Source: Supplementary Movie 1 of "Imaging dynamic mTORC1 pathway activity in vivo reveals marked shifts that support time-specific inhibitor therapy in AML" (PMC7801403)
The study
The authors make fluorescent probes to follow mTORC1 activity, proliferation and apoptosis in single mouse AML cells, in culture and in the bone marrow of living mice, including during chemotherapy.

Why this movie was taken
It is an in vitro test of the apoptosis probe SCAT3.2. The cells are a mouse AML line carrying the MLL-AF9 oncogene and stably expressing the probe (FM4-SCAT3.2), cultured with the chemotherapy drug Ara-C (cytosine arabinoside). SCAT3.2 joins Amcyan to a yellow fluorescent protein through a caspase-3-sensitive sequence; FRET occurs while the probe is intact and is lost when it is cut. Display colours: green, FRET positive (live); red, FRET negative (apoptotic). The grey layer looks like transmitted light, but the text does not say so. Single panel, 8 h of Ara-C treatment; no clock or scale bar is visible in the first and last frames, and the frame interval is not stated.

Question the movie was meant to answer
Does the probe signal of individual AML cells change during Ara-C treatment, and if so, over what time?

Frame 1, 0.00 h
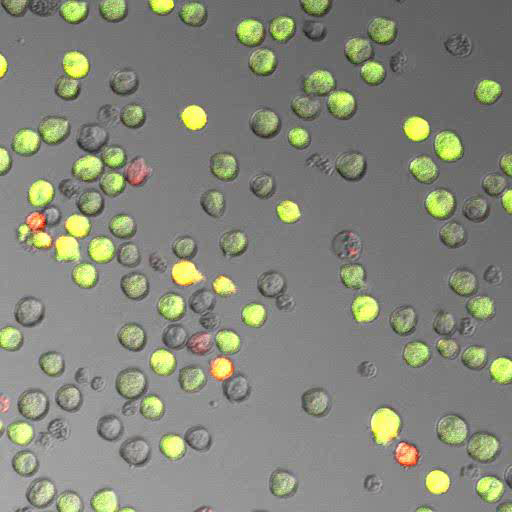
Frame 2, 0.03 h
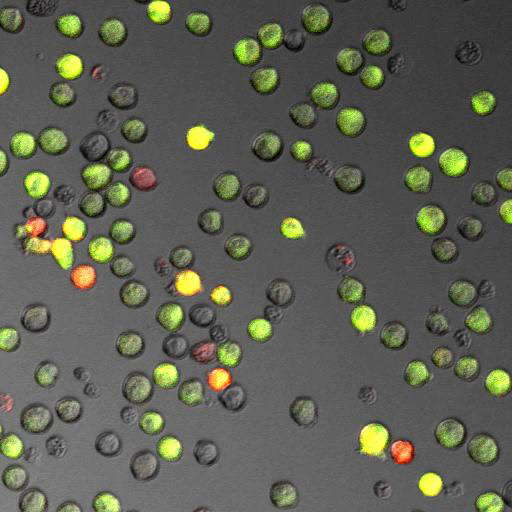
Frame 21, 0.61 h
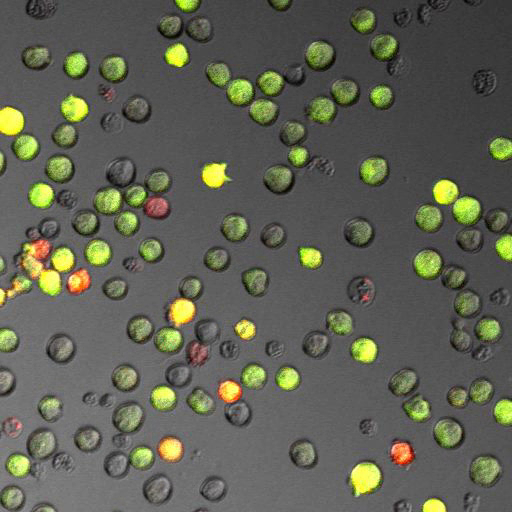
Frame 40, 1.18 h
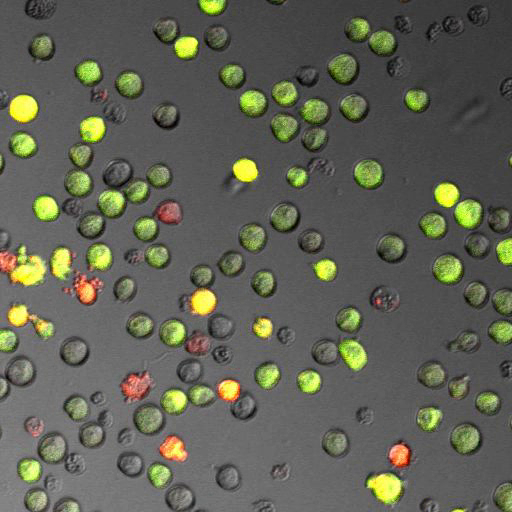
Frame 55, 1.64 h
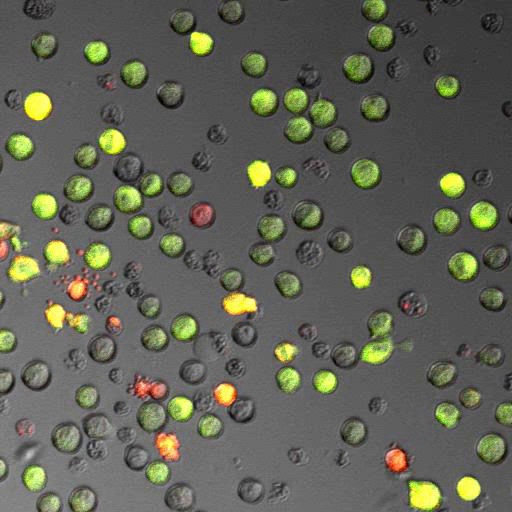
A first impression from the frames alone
A strongly FRET-negative cell stays compact for the whole 8 h, well past the lysis time of other apoptotic cells. Frames: this cell is FRET-negative at 0.00 h and still compact, bright and in contact with the same large dim blast at 8.00 h, with at most small bodies beside it late on. The first four tracked switchers swelled and leaked 4-5.5 h after switching. Inference: it either stopped in a non-lytic post-caspase state, for example with low gasdermin E or well-kept ATP, or it survived caspase activation. It differs from the dim FRET-negative cell because it is bright and never breaks up in the movie. Contact with its neighbour may be chance.

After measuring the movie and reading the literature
One apoptotic leukemia cell stays whole throughout
One leukemia cell that already carried the cell-death signal when filming began stayed whole for the nominal 8 hours, while the four cells seen both switching and bursting did so 4.2-5.5 hours apart; it is one real cell of unknown age, and why it did not burst is untested.

What cannot be tested comes first. The movie has no membrane dye, does not show this cell switch, ends at nominally 8 h and has no untreated counterpart. Cause and mechanism are therefore open.

When leukemia cells here activate caspase-3, the probe turns red, the cell usually blebs and condenses, and hours later it swells or leaks and suddenly loses fluorescence. That matches secondary necrosis as scored elsewhere with similar sensors. The first reader pointed to one cell that never reaches that step.

The observation stands for 1 cell in 56 of 56 distinct images. Its colour ratio and unsaturated rim place it with switched cells. 'Strongly' FRET-negative is wrong: the display is saturated and it is the least red of its class. It shrinks about 10%, and does not swell, dim or bleb. The small body beside it drifted in.

Four of four cells with both events visible lysed 4.2-5.5 h after switching. Staying whole past 8 h is unlikely under that spread (about 2%, allowing for n=4), but this is one chosen cell, and ten later switch detections are censored. More importantly, it was already red at the start. Cells found red are biased toward those that stay red longest (inference). Of four followed, two lysed and two still held signal at 8 h: the target, and a dim red cell that stayed whole to about 7.3 h before fragmenting. Since untreated cultures contain about 5% apoptotic cells, its state cannot be tied to Ara-C.

My reading is a condensed apoptotic cell that has not yet lysed. Evidence against is real: its roundness and stillness are no different from round unswitched cells, its whole-cell ratio drifts toward green, and no blebbing was seen. The unsaturated rim shows no significant recovery, so survival is disfavoured but not excluded; nor is a fluorescent corpse or aggregate. Contact with the dim blast persists with a drifting angle and says nothing about cause.

Suppl. Fig. 5 and the paper passages treat switching and percentages, not post-switch fate. The nearest paper opened, PMC5253725, already reports sensor-cleaved, doxorubicin-treated cells that did not become necrotic 8-10 h after caspase activation. Gasdermin E loss delays or blocks ballooning in some cells but is dispensable in others. What is left as new is a single AML cell outlasting its siblings. Many observed switches followed longer with a membrane-impermeant dye would decide whether a separate group exists.

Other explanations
1. Tail of one broad lysis-time distribution, about to lyse: about 17%. For: unknown switch time, n=4 comparators, 2 of 4 initially red cells outlast 7 h. Against: 4.2-5.5 h cluster; no swelling or dimming by 8 h.
2. Fixed fluorescent corpse or aggregate: about 12%. For: inert, saturated, history unseen. Against: cell-like outline with slightly uneven early edges and the saturated-core, red-rim pattern of observed switchers. Not excluded.
3. Survived caspase activation: about 5%. For: whole-cell R/G falls, unsaturated-rim G/R drifts up 0.285 to 0.309, and stillness equals that of unswitched cells. Against: the rim drift is not significant (rho 0.21, p 0.12) and stays far below unswitched 0.73; no division.
4. Bright unswitched cell misread through saturation: about 5%. Against: ratio and rim gaps.
5. Protection by the neighbouring blast: about 1%. One pair, rotating contact; no test possible.
6. Tracking swap or repeated frames: excluded by viewing all 56 images.

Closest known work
Nearest: PMC5253725 (passages opened). DEVD-FRET sensor cells, loss of soluble probe scored as secondary necrosis; average delay 45 min to 3 h for most compounds, but with doxorubicin in U251 cells 'none of the cells turned to necrosis even after 8-10 h of caspase activation'. Same: sensor-cleaved cells intact past 8 h. Differs: adherent glioma, other drug, switch observed. Left as new: only that 1 AML cell does this beside siblings that lyse at 4.2-5.5 h.
PMC9043813 (passages opened): Casper FRET in NALM6 leukemia cells; apoptosis, then sudden probe loss with swelling, interval compared between killer types. Differs: T-cell killing.
PMC5216131 (passages opened): DFNA5-null macrophages bleb without ballooning.
PMC8720079 (passages opened): GSDME loss delays but does not prevent permeabilization.
PMC6288192 and PMC12697764, passages opened: GSDME dispensable in Jurkat/THP-1 and in DT-treated HeLa.
PMC12401683 (passages opened): NINJ1 and lysis of apoptotic cells and bodies.
PMC9942801 (opening passages): HeLa survival after caspase activation.
PMC6303304 (passages opened): time-to-death in MOLM-13; no caspase-to-PI delay in the passages read.

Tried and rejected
- My earlier count of five initially red cells with three lysing was wrong: tracks 0 and 12 are one dim red cell. The corrected count is four, two lysing.
- Stillness as evidence of death: rejected, since round unswitched cells score the same.
- FRET recovery: whole-cell R/G falls, but red is saturated and the unsaturated rim shows no significant trend.
- Late bodies shed by the target: rejected.
- Lognormal P(>8 h) of 5e-07: not relied on; four events, hand-picked cell, unknown start. Two of the censored entries come from cells first seen at or near an edge.
- Area and colour after cells 4 and 6 lysed include debris or neighbours; not used.
- Automatic tracks split or merge some objects; lysis was checked by eye in a check.
- Movies 2 and 3 cannot test the state.

